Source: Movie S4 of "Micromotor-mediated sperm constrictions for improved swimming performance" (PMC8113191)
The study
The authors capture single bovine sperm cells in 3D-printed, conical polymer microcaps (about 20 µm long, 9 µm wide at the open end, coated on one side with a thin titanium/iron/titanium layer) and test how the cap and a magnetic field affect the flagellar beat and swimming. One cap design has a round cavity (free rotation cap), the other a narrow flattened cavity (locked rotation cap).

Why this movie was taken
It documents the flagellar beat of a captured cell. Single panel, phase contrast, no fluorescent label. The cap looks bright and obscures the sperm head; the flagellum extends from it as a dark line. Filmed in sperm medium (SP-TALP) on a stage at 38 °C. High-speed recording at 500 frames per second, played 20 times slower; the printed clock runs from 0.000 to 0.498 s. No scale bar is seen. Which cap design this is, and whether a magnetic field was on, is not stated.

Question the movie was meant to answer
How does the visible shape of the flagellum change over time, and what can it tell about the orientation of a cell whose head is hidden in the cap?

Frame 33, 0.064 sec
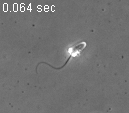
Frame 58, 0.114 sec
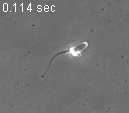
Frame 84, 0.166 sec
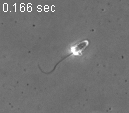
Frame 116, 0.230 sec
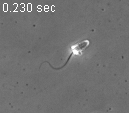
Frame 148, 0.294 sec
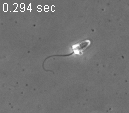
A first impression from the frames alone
Out-of-plane phases seem to alternate between two kinds, so the full pattern may repeat every 0.156-0.16 s, not 0.08 s. Seen: frames 8 (0.014 s), 50 (0.098 s), 86 (0.170 s) and 129 (0.256 s) each come 14 ms before a sampled view with a dark tail end, so they can be compared at about the same phase. In frames 8 and 86 the proximal tail is thin and straight, with an abrupt distal bend and the tail continuing beyond it. Frames 171 (0.340 s) and 250 (0.498 s) resemble these distally. In frames 50 and 129 the tail next to the cap is blurred and less straight; frame 207 (0.412 s) is also faint near the cap. The blurred views are 0.158 and 0.156 s apart. Known: sperm beats can have unequal principal and reverse bends. Inference: a steady, non-rolling 3D beat at 12-13 Hz should repeat every cycle. A perfectly symmetric planar beat at exactly three beats per roll would also look alike every half-turn. Alternation therefore suggests a cell showing opposite faces with an asymmetric or twisted beat, a roll-counter-roll, or a period-doubled beat. This could help separate the readings the notes leave open, but only about seven cycles are seen and sampling is every 14 ms.

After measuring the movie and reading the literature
Rolling, slightly lopsided sperm shows alternate faces
In one capped bull sperm the visible tail pattern repeats best every 0.16 s rather than every 0.08 s, probably because a slightly lopsided tail beats about three times per full roll, so the roughly 12 Hz rhythm on screen would be slower than a true beat near 18 Hz.

Two checks do not favour a general claim. The alternation appears in one cell over about three periods, and the only other fast movie, a free cell, does not show it. Roll direction and the 3D bend were not measured.

A capped sperm hides its head, so only the tail reveals its orientation. The first reader noticed two kinds of straight-tail moment. In this cell the tail image matches better after two cycles (81 frames, 0.162 s) than after one, in 18 of 18 analysis settings. Cycles 1 and 3, and 2 and 4, match at 0.76; neighbours at 0.58-0.64. Near the cap a 6.15 Hz position term exceeds offset-frequency controls; further out it does not. A disturbed fifth cycle breaks the pattern.

The likeliest cause is full rolling with a slightly lopsided beat. A flat beat that turns with the cell shows the camera two rhythms, beat minus roll and beat plus roll. The lines near 12.3 and 24.6 Hz then mean an 18.5 Hz beat and a 6.2 Hz roll, three beats per roll. A tail with no mean bend would look alike every half-roll; a mean bend leaves only the full-roll repeat, as a simulation shows. That the bend is the cause is inferred.

The two-rhythm step has one independent test. In the free cell, head flashes give a 7.95 Hz roll, and the tail alone gives 7.9-8.0 Hz and a 20.8 Hz beat. The asymmetry step fails to repeat there: opposite faces look alike, which a more symmetric beat would give. In 3 of 3 free-rotation caps in Movies S1 and S5, a weaker line also sits at the inferred roll rate, a match noticed afterwards.

The paper describes flips and 360-degree rolling but not the two faces. Its Fig S1 free-cap kymograph shows three bends per flip and alternating strength, uncommented. PMC8249298 already says rolling adds frequencies to projected tails, and PMC8387022 describes asymmetric beating in rolling bovine sperm. This is a new case of a known kind.

A further possibility is open. The paper plots 10-11 Hz beats for free caps and 16-18 Hz for locked caps and reads the lower frequencies as a load response. In four free-type cells and two locked ones, allowing for roll moves the means to 16.3 and 18.3 Hz. Two free-type cells still beat slower than both locked ones, so a real slowing remains possible. Re-analysing the authors' 500 fps recordings, with roll measured in each cell, would decide.

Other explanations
1. Non-rolling 3D beat at 12.3 Hz with period doubling: one frequency plus harmonic gives 0.822 vs 0.854 at 6 px and 0.859 vs 0.905 at 12 px, with one free frequency fewer; a modest margin in S4. S3 and the non-harmonic line pairs in S1 and S5 argue for rolling. About 8%.
2. Roll-counter-roll: adding its lines (f_b, f_b plus/minus 2f_r) raises R2 only 0.948 to 0.952 and 0.952 to 0.961, and the lower line is twice the upper. Depends on phase assumptions; direction not measured. The paper reports continuous 360-degree cap rotation. About 9%.
3. Symmetric beat slightly off 3:1: at ratio 2.9 the simulation makes lag 81 worse than lag 40, opposite to the data. About 5%.
4. Artefact of drift or registration: lag 81 wins in 18 of 18 settings. About 3%.
5. Twist, one-sided focus or a chance run over three periods rather than a mean bend: not excluded; about 15% in total as cause of the alternation.

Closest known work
PMC8249298, passages opened, nearest: says a 2D projection of a rolling sperm contains frequency contributions from rolling and may look non-periodic. Same principle, with 3D holography of human and sea urchin sperm. Left as new: the near 3:1 alternation in a capped bull sperm, and the possible effect on the FRC-LRC beat comparison.
PMC8387022, passages opened: bovine sperm roll with an intrinsically asymmetric beat. Same biology; no alternating flips or sidebands in the passages read.
PMC4354980, abstract only: mouse roll intervals tied to beat frequency, asymmetric beat.
PMC6023239, abstract only: mouse alternating roll direction (rival 2).
PMC11809349, abstract only: simulation of rotation with asymmetric beats.

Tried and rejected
- Cap angle from bright blobs in S4: erratic; replaced by tip tracking.
- Traces at 26-34 px: tail leaves the line or folds; uninformative.
- Darkness as odd-harmonic test at 12-18 px: no better than controls.
- Alternate head-flash intervals in S3 (30, 35, 34, 29, 31, 31, 29 frames): no clean alternation.
- S3 two-face image test: no alternation.
- S1 FRC magnetic as fundamental plus second harmonic: 17.8 is not 2 x 8.6; read as sidebands, but its 4.6 Hz roll is below the paper's 5.7 Hz mean.
- LRC line at 1.4 Hz: ranks high but low frequencies are detrended, so not used as evidence.
- S2: too small and every second frame kept.

